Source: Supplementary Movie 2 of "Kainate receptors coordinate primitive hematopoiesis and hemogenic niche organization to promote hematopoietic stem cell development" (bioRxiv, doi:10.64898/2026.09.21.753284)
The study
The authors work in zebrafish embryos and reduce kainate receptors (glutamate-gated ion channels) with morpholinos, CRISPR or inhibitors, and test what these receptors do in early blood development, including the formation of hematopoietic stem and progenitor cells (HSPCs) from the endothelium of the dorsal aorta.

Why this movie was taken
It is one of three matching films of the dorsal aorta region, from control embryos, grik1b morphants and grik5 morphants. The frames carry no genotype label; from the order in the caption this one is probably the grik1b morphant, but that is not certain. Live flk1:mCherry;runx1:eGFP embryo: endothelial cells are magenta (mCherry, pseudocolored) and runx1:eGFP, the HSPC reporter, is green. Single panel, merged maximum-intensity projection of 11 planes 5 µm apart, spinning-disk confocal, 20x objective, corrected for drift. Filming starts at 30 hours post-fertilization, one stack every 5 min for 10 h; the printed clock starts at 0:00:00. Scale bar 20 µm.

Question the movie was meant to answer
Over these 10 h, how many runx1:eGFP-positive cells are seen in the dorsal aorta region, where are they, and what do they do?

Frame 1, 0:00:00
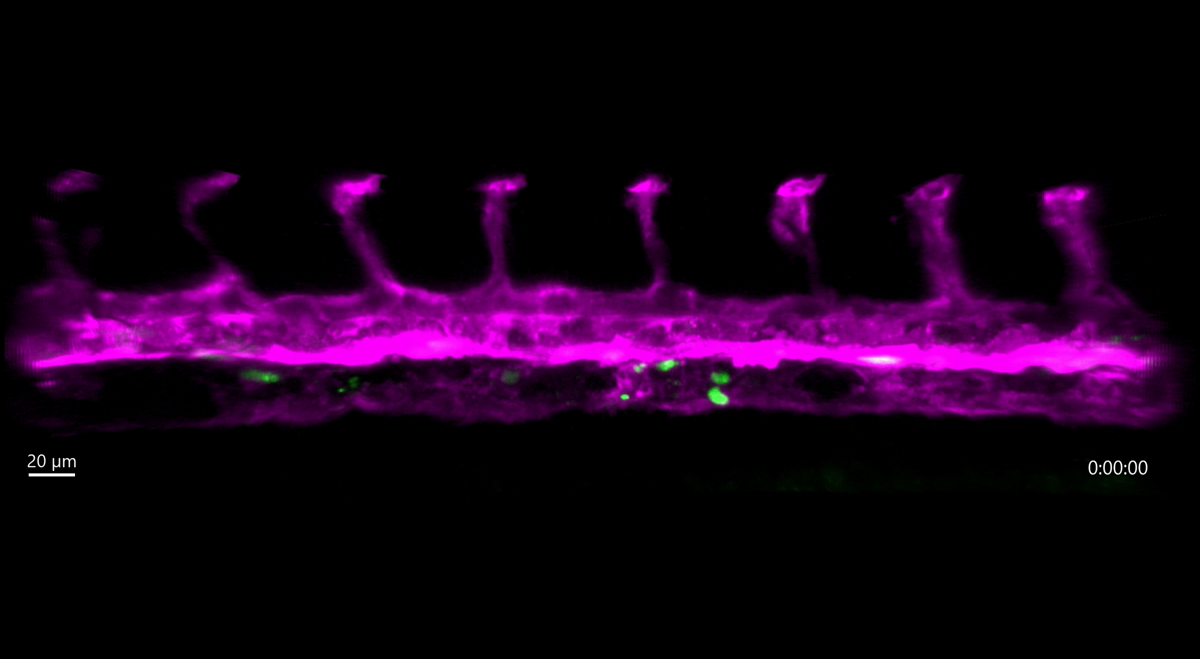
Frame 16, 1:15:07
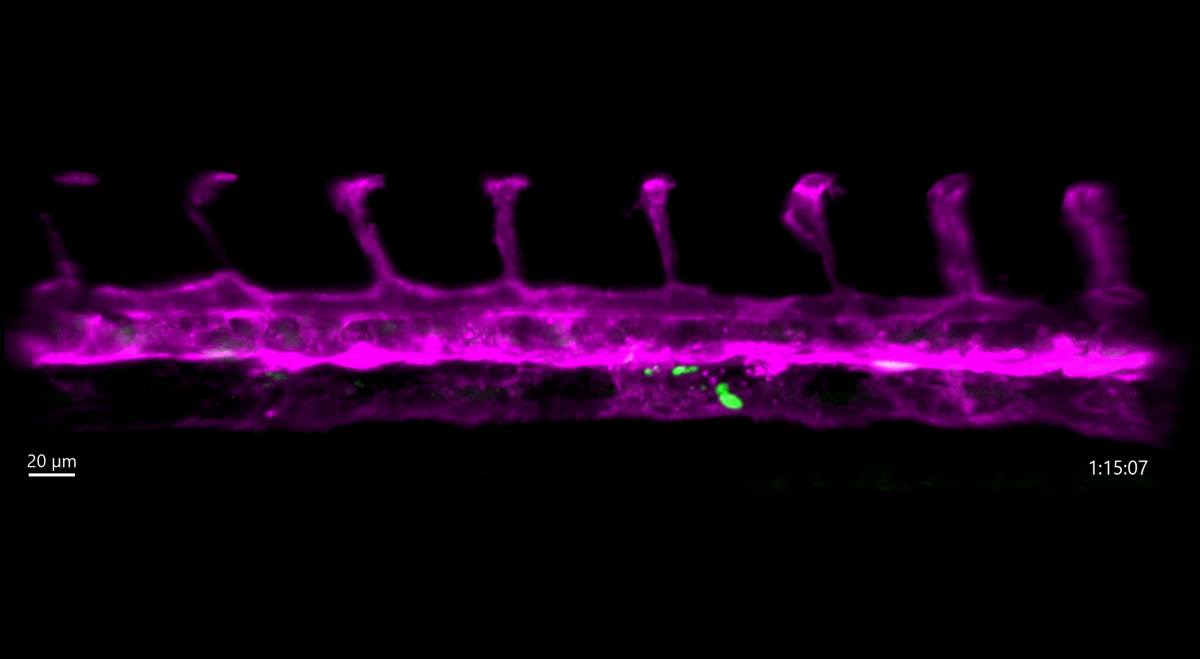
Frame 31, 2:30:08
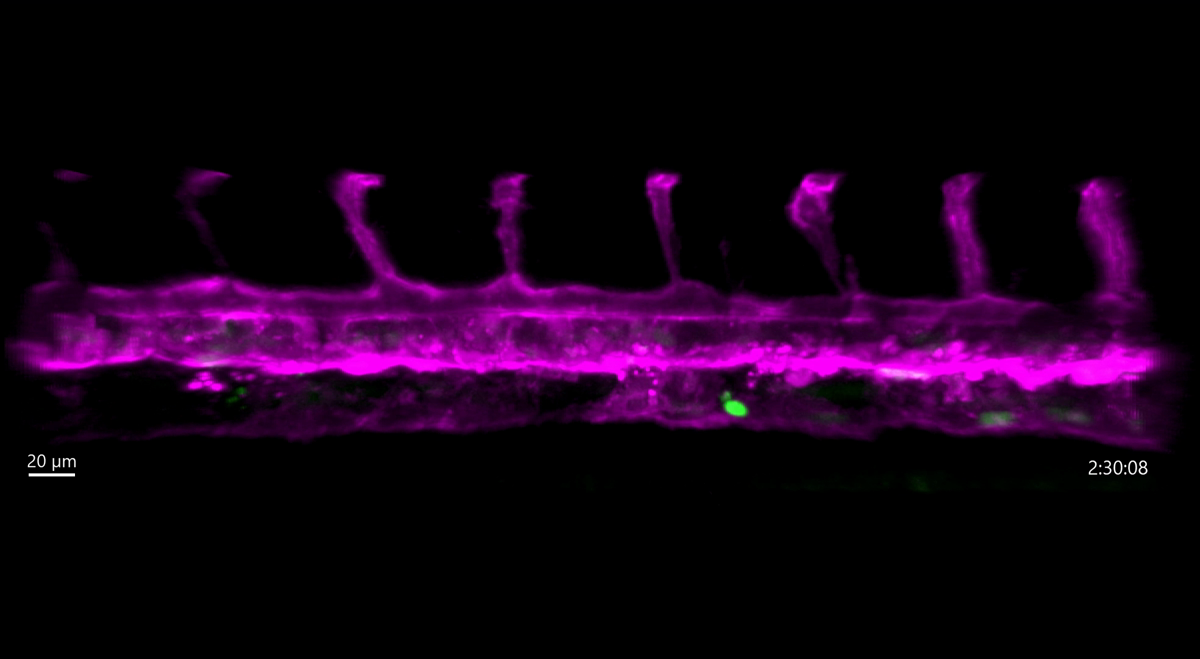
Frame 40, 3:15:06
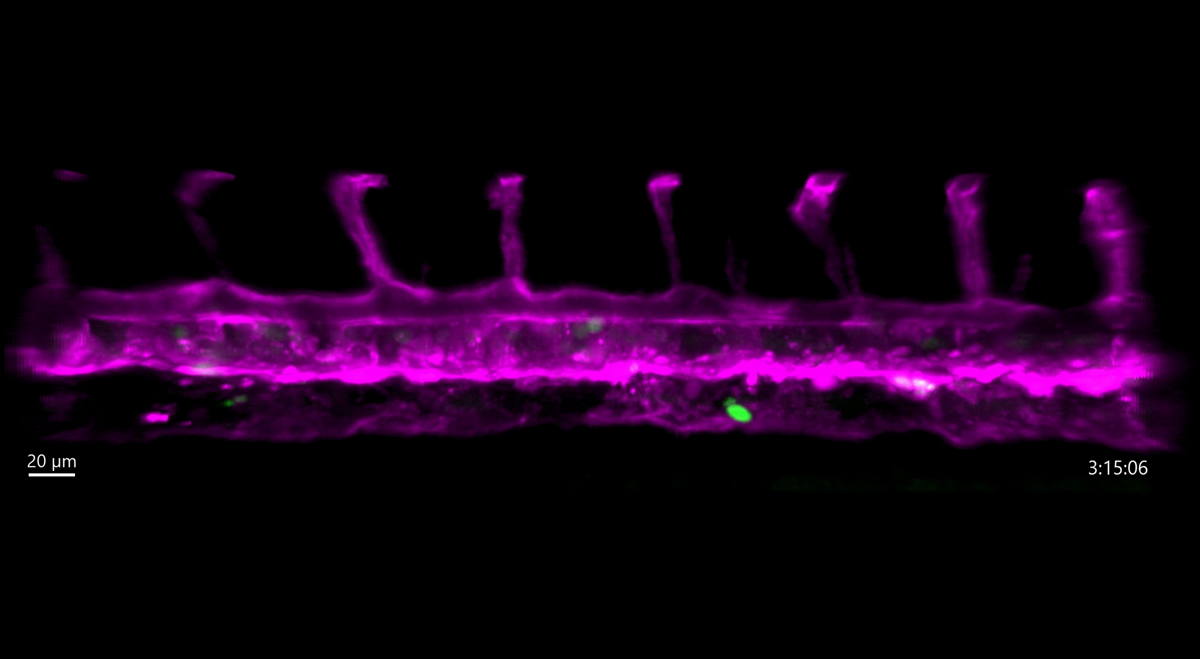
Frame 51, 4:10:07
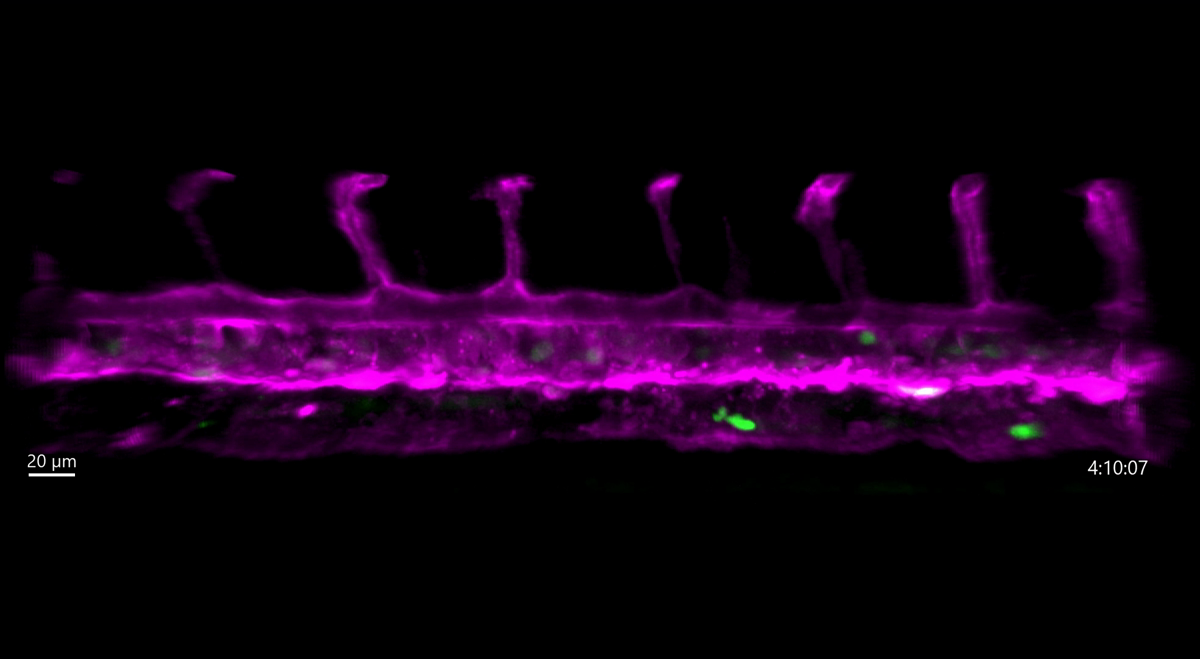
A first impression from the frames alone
The aorta deepens markedly over 10 h while the trunk lengthens only slightly. Seen: by eye from the contact sheets, the roof-to-floor distance grows by roughly 40-50% between the first and last frames. It rises fairly steadily and is already clear by about 5:25. Intersegmental vessel spacing grows only by a few percent, and the vein's depth barely changes. The notes do not mention this. Established: endothelial shape, flow and hemogenic cell contraction and exit all influence aortic calibre, and wall stretch and flow influence hemogenic emergence. Inference: few cells leaving the floor, or altered endothelial tone or flow, could leave a wide aorta, or widening could itself change emergence. A roll of the embryo, or aortic floor and vein roof separating in projection, could mimic widening.

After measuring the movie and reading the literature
Aorta widening is normal, also in the control
The main artery in this probable grik1b-depleted fish embryo becomes about 40% deeper during the 10-hour film, but the artery in the probable control film deepens at least as much, and earlier work on normal fish of this age already describes widening.

What could not be tested comes first. These are projections of one embryo per condition, genotype is inferred from caption order, and without z-stacks neither true diameter nor a roll of the embryo can be measured.

Within that limit, the aorta in this film does get deeper. Between 30 and 40 hpf its roof-to-floor distance rises in 8 of 8 windows, from a median of 27.7 µm to 42.1 µm near 7 h, and ends at 39.7 µm. Three other measurements give gains of 38-41%, with 2 of 17 windows in each not following, and a synthetic 1.3-fold stretch is recovered. Intersegmental vessel spacing grows only about 6% and the vein about 16%. The first reader's 40-50% is about right, but the rise is not steady to the end: depth falls slightly after 7 h in 15 of 17 windows.

What fails is the link to few emerging blood stem cells. The first reader named the refuting test, the same widening in controls. In Movie 1, the probable control and by eye the film with the most runx1:eGFP cells along the floor, depth rises in 8 of 8 windows, from 21.6 to 36.8 µm. One automatic tracker reported no change there, but its overlay shows it following the bottom of the vein. A ridge tracker held in 10 of 17 windows, and all 10 rose. Movie 3, probably grik5, rises in the 5 of 8 windows that could be followed.

The best explanation is ordinary development. Published work states that the normal zebrafish aorta widens from about 24 to about 32 µm by 42.5 hpf once flow begins, and then narrows (PMC8085226). Abolishing flow reduces aortic diameter (PMC7578835), and narrowing between 48 and 72 hpf follows endothelial elongation (PMC11392406). Our gains are larger than published, so tilt or projection may contribute. The two roof lines in the main film also move apart by 6-7 px, which fits either a growing vessel or a roll; only translational drift was corrected. The cause, whether flow, pressure or cell shape, was not measured.

In the figures and passages examined, the paper follows no aortic calibre over time. It shows abnormal vessel morphology at 30 hpf (Fig. 2d), budding counts at 30 and 48 hpf (Figs 3 and 4), and circulation reduced only in grik5 embryos (Supplementary Fig. 3).

A weak lead remains: the probable grik1b aorta starts wider and stops widening sooner than the control. One embryo each cannot separate this from normal variation.

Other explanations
1. Knockdown or scarce cell exit leaves a wide aorta (first reader): under 5%. Against: the probable control deepens at least as much (1 of 1 control film). Limit: genotype is inferred from caption order.

2. Roll or tilt, or projection separating aortic floor from vein roof: about 10% as the main cause, more as a contributor. For: only projections exist, drift correction was translational only, and in the main film the two roof lines also move apart, by 6-7 px (from 20-24 to 27-30 px, 4 of 4 windows). This corrects my earlier statement that their spacing is constant: it removes one argument against a roll, although a growing vessel would spread them too. Against: the same direction in three embryos.

3. Bleaching, display or threshold artefact: under 5%. Against: ridge position does not depend on overall brightness, saturation in the band is small, the stretch control is recovered.

4. Uniform trunk growth: rejected, axial gain only about 6%.

5. Widening itself alters emergence: cannot be tested with one embryo per condition.

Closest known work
PMC8085226 (opened, passages) is nearest: same vessel and stage. It states that normal aortic diameter rises from about 24 to about 32 µm by 42.5 hpf once flow starts, then decreases. It differs in having no kainate receptor knockdown and a smaller gain. Left as new: only that the same direction is seen in two probable morphants.

PMC7578835 (opened, passages): nifedipine or tnnt2 morpholino reduces aortic diameter, supporting flow-dependent calibre; not a 30-40 hpf time course.

PMC11392406 (opened, passages): aortic diameter falls between 48 and 72 hpf as cells elongate; later stage, opposite direction.

PMC10798624 (opened, passages): she mutants have an enlarged aorta, measured at 1-4 dpf; genetic cause, no film of this window.

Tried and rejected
The inner-line tracker was noisy in Movies 1 and 3 and is not used. The lower-edge tracker followed the vein bottom in Movie 1 and in parts of Movie 3. The ridge tracker jumped to the roof in 7 of 17 Movie 1 windows and followed the vein in several Movie 3 windows, so its 17 of 17 rise and x1.64 in Movie 3 are not used. Vein depth failed in several Movie 1 windows. Frame-to-frame change as a flow proxy had no positive control; no flow claim is made. A roll test needs z-stacks. The abrupt jump near frame 11 of Movie 3 was not interpreted.

